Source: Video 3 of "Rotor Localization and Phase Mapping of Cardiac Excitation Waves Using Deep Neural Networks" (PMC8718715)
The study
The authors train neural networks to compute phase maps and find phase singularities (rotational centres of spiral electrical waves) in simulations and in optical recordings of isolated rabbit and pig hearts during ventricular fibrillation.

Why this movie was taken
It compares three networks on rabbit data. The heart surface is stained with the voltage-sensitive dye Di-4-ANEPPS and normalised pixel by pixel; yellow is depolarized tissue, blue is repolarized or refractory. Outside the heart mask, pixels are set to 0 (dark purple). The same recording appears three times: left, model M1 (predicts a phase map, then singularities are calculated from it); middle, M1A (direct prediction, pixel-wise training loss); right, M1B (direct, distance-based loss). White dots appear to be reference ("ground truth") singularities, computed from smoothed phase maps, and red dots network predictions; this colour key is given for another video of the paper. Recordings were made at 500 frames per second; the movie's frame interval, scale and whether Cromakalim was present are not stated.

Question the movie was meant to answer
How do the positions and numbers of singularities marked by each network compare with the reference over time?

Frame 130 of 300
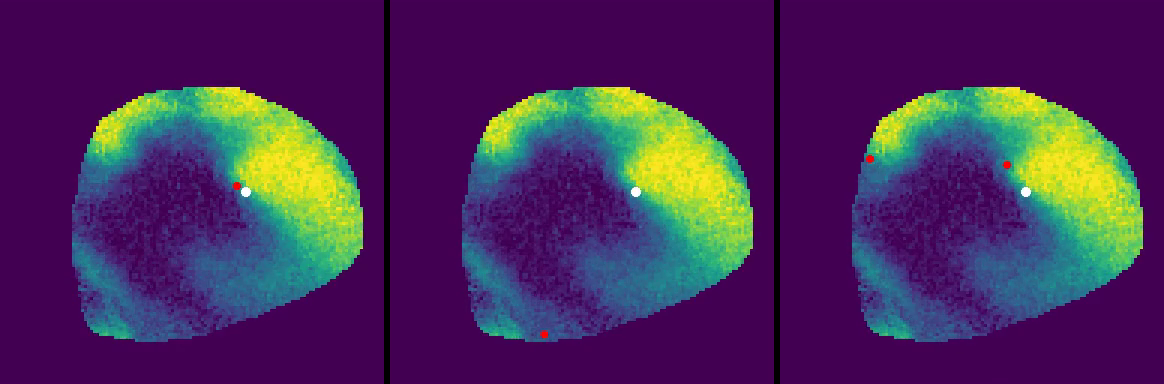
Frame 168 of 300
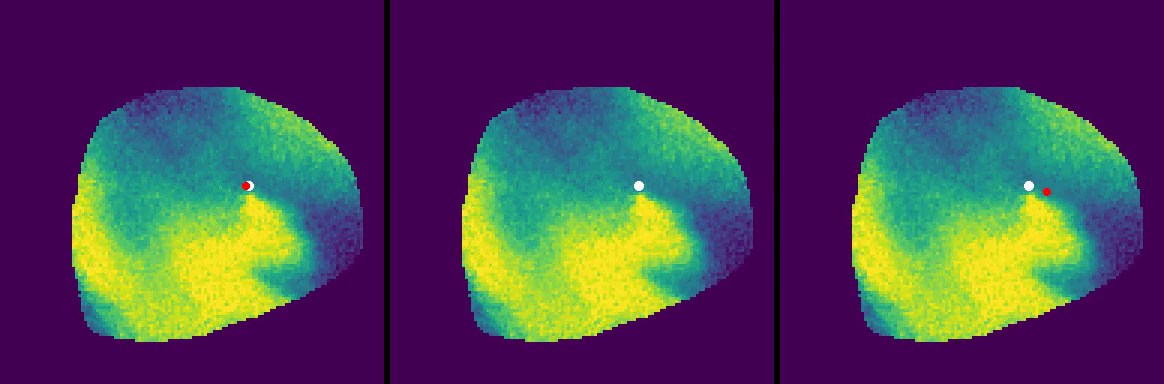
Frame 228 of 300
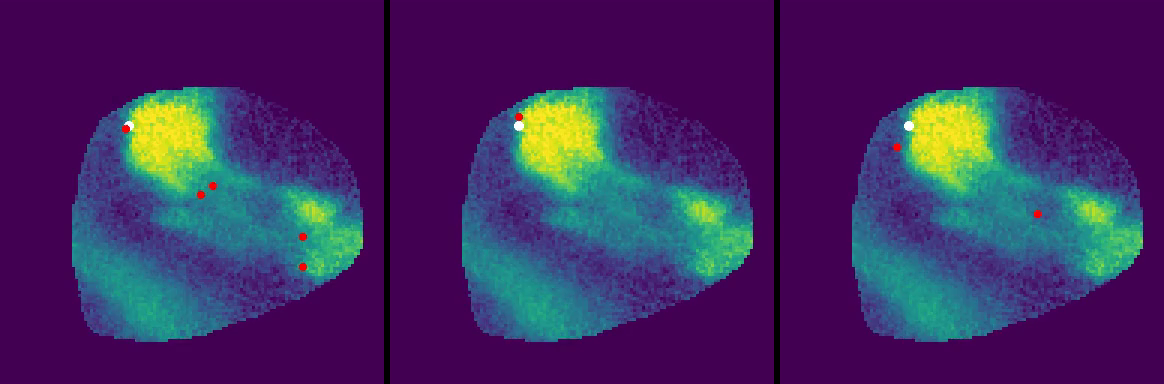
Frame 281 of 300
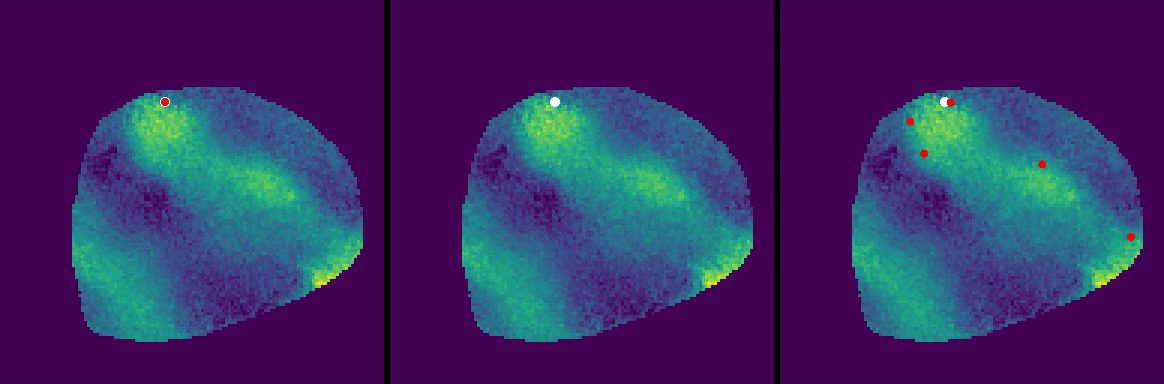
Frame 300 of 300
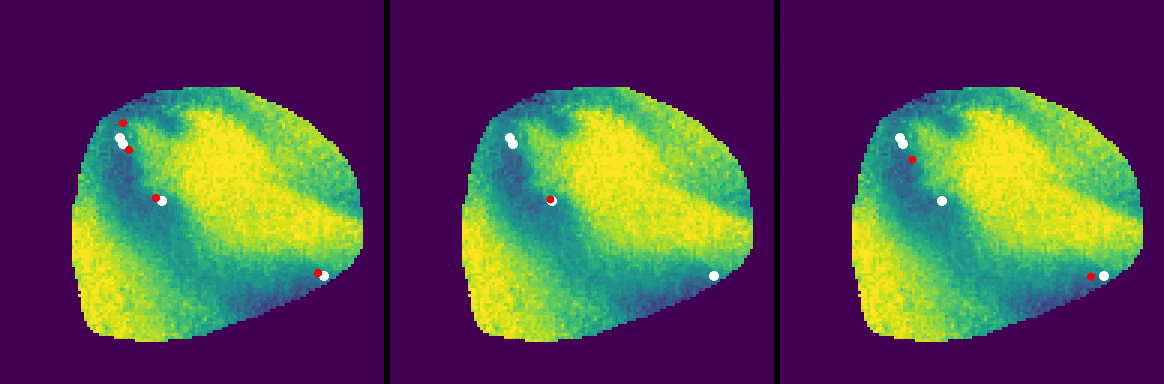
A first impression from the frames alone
Upper-right muscle appears to cycle more slowly than its neighbour and slips in phase until the two fire together. Frames: the upper part of the kymograph line fires near 210, 236, 266 and 296, so its intervals lengthen to about 30 frames. The lower end fires near 231, about 254, 277 and 299, about 23 frames apart. The central muscle is depolarized at 248 and 274 while the upper-right is fading, but at 300 both are depolarized and fused. Established: regions with different activation rates can be separated by intermittent, Wenckebach-like conduction block. Inference: the border singularities and stalled fronts at 272-281 may mark a temporary frequency boundary with roughly 3:2 conduction, not a one-off refractory block. The notes record the extra lower beats and the stall, but not the phase slip. Beat times are read by eye, and only about three cycles are visible.

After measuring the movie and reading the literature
Heart patch loses one beat to its neighbour
In one recording of a fibrillating rabbit heart, a patch of muscle makes 10 beats while the muscle beside it makes 11, so the two drift by about one beat and end up firing together; the 3-to-2 ratio first proposed is wrong, and the cause of the drift is untested.

During ventricular fibrillation, electrical waves circulate over the heart and neighbouring areas need not fire equally often. The first reader saw the upper-right muscle cycling more slowly than the centre across an oblique border until both fired together, and proposed 3:2 conduction with Wenckebach-like block.

Two results speak against that. In frames 205-300 both sides have four beats, in 214 of 214 upper-right and 168 of 168 central pixels. And the fast 'lower end' of the kymograph lies on the border itself, where pixels fire with the upper-right wave at 228 and with the central wave at 246, 272 and 297; counting across that switch makes the 23-frame interval.

What remains is real. I turned colour back into voltage, merged the three copies to remove dots and timed upstrokes. From frame 30, 214 of 214 upper-right pixels have 10 beats and 166 of 168 central pixels have 11. Mean cycles are 28.0 and 24.9 frames. The upper right goes from leading the same-numbered central beat by 5 frames to trailing by 25, about one cycle, and meets the next central beat at 291-293; most of this had accumulated by frame 156. The ratio is 9 to 10 intervals.

The border is not a fixed barrier. On one transect, the first 4 of 10 upper-right beats cross with steps of 1-3 frames; the last 6 show steps of 8-14 frames at shifting positions. So block recurs, and is not a one-off.

Why it forms is untested. Half-height duration is longer in the upper right (15 v 12 frames), but the left area overlaps (13.5), and amplitudes are normalised. The lag lengthens late (14, 15, 21, 25), as Wenckebach conduction would, but the last upper-right beat starts at the right edge at 286, after the tissue repolarised, and no lengthen-drop-reset sequence is complete. Entry from out of view or within the wall is inference.

It is also not rare: 62% of pixel pairs at 30-45 grid pixels differ by at least one beat, part of the left side also has 10 beats, and one pig movie varies similarly. A wandering singularity passing between two sites gives such a difference.

The source paper uses this movie to score singularity detection; the passages and Figures 4-9 opened show no regional rates. Rate differences across block lines (PMC6456660) and singularities on block lines in rabbits (PMC8494009) are known.

Verdict: one modest, real phase slip in one recording. The 3:2 ratio is excluded; Wenckebach conduction and a lasting frequency boundary are unproven. A longer recording of this view would decide.

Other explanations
1. Ordinary meandering spirals with no lasting domain: a singularity passing between two sites changes their relative count by one (established). FOR: 62% of pixel pairs 30-45 grid pixels apart differ by at least one beat at prominence 40, 67% at 25. AGAINST: UR is coherent, 214/214. About 55%; compatible with the best explanation, since it concerns persistence.
2. Wenckebach-like conduction into UR. FOR: lag 14, 15, 21, 25; the 236-264 map looks continuous. AGAINST: that beat still has an 8-frame step; the last UR beat enters at the right edge after repolarisation; 0 complete lengthen-drop-reset sequences; equal counts in the window. About 10%.
3. 3:2 frequency boundary. AGAINST: 4 v 4, and 9 v 10 intervals overall. Under 3%.
4. Border double-counting produces the 23-frame interval. FOR: the site switches between UR and central waves. About 90% for that interval; does not explain UR v C.
5. Noise or display artefact. AGAINST: agreement over hundreds of pixels and five thresholds. Under 3%.
6. Intramural waves contribute. FOR: central islands appear with no visible feeder at 218 and 240-242. About 30%, untestable here.

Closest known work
Nearest: PMC6456660 (passages opened), rat hearts. Same: a slower region across a line of conduction block, waves detouring, action-potential restitution differences. Differs: between ventricles, mostly 2:1, in tachycardia; rates were similar in VF.
PMC8494009 (passages opened), rabbit ventricular tachycardia. Same: singularities lie on conduction-block lines that separate different phases. Differs: no beat-count slip in the passages read.
PMC7983010 (passages opened), rat VF: dominant-frequency areas; no beat-by-beat slip in the passages read.
PMC6215772 (passages opened): review of frequency and block mapping.
PMC4935945 (not opened; abstract opening): 'dynamical Wenckebach block'.
Sheep VF frequency domains with Wenckebach-like block are recalled from memory as a lead; not found by the searches.
Left as new: only the beat-by-beat account of one one-cycle slip within one view of a rabbit heart in VF.

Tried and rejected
- 3:2 ratio: rejected by beat counts at five thresholds and Hilbert cycles.
- 'Fast lower end': rejected as border capture from both sides.
- Fixed anatomical border: not favoured; 4 of 10 beats cross with steps of 3 frames or less.
- Last UR beat conducted straight across: not favoured.
- Long action potentials as a sufficient cause: not shown; the left area overlaps.
- First decoding script failed on a missing module, replaced.
- Literature searches on VF frequency domains returned mostly atrial or clinical papers.

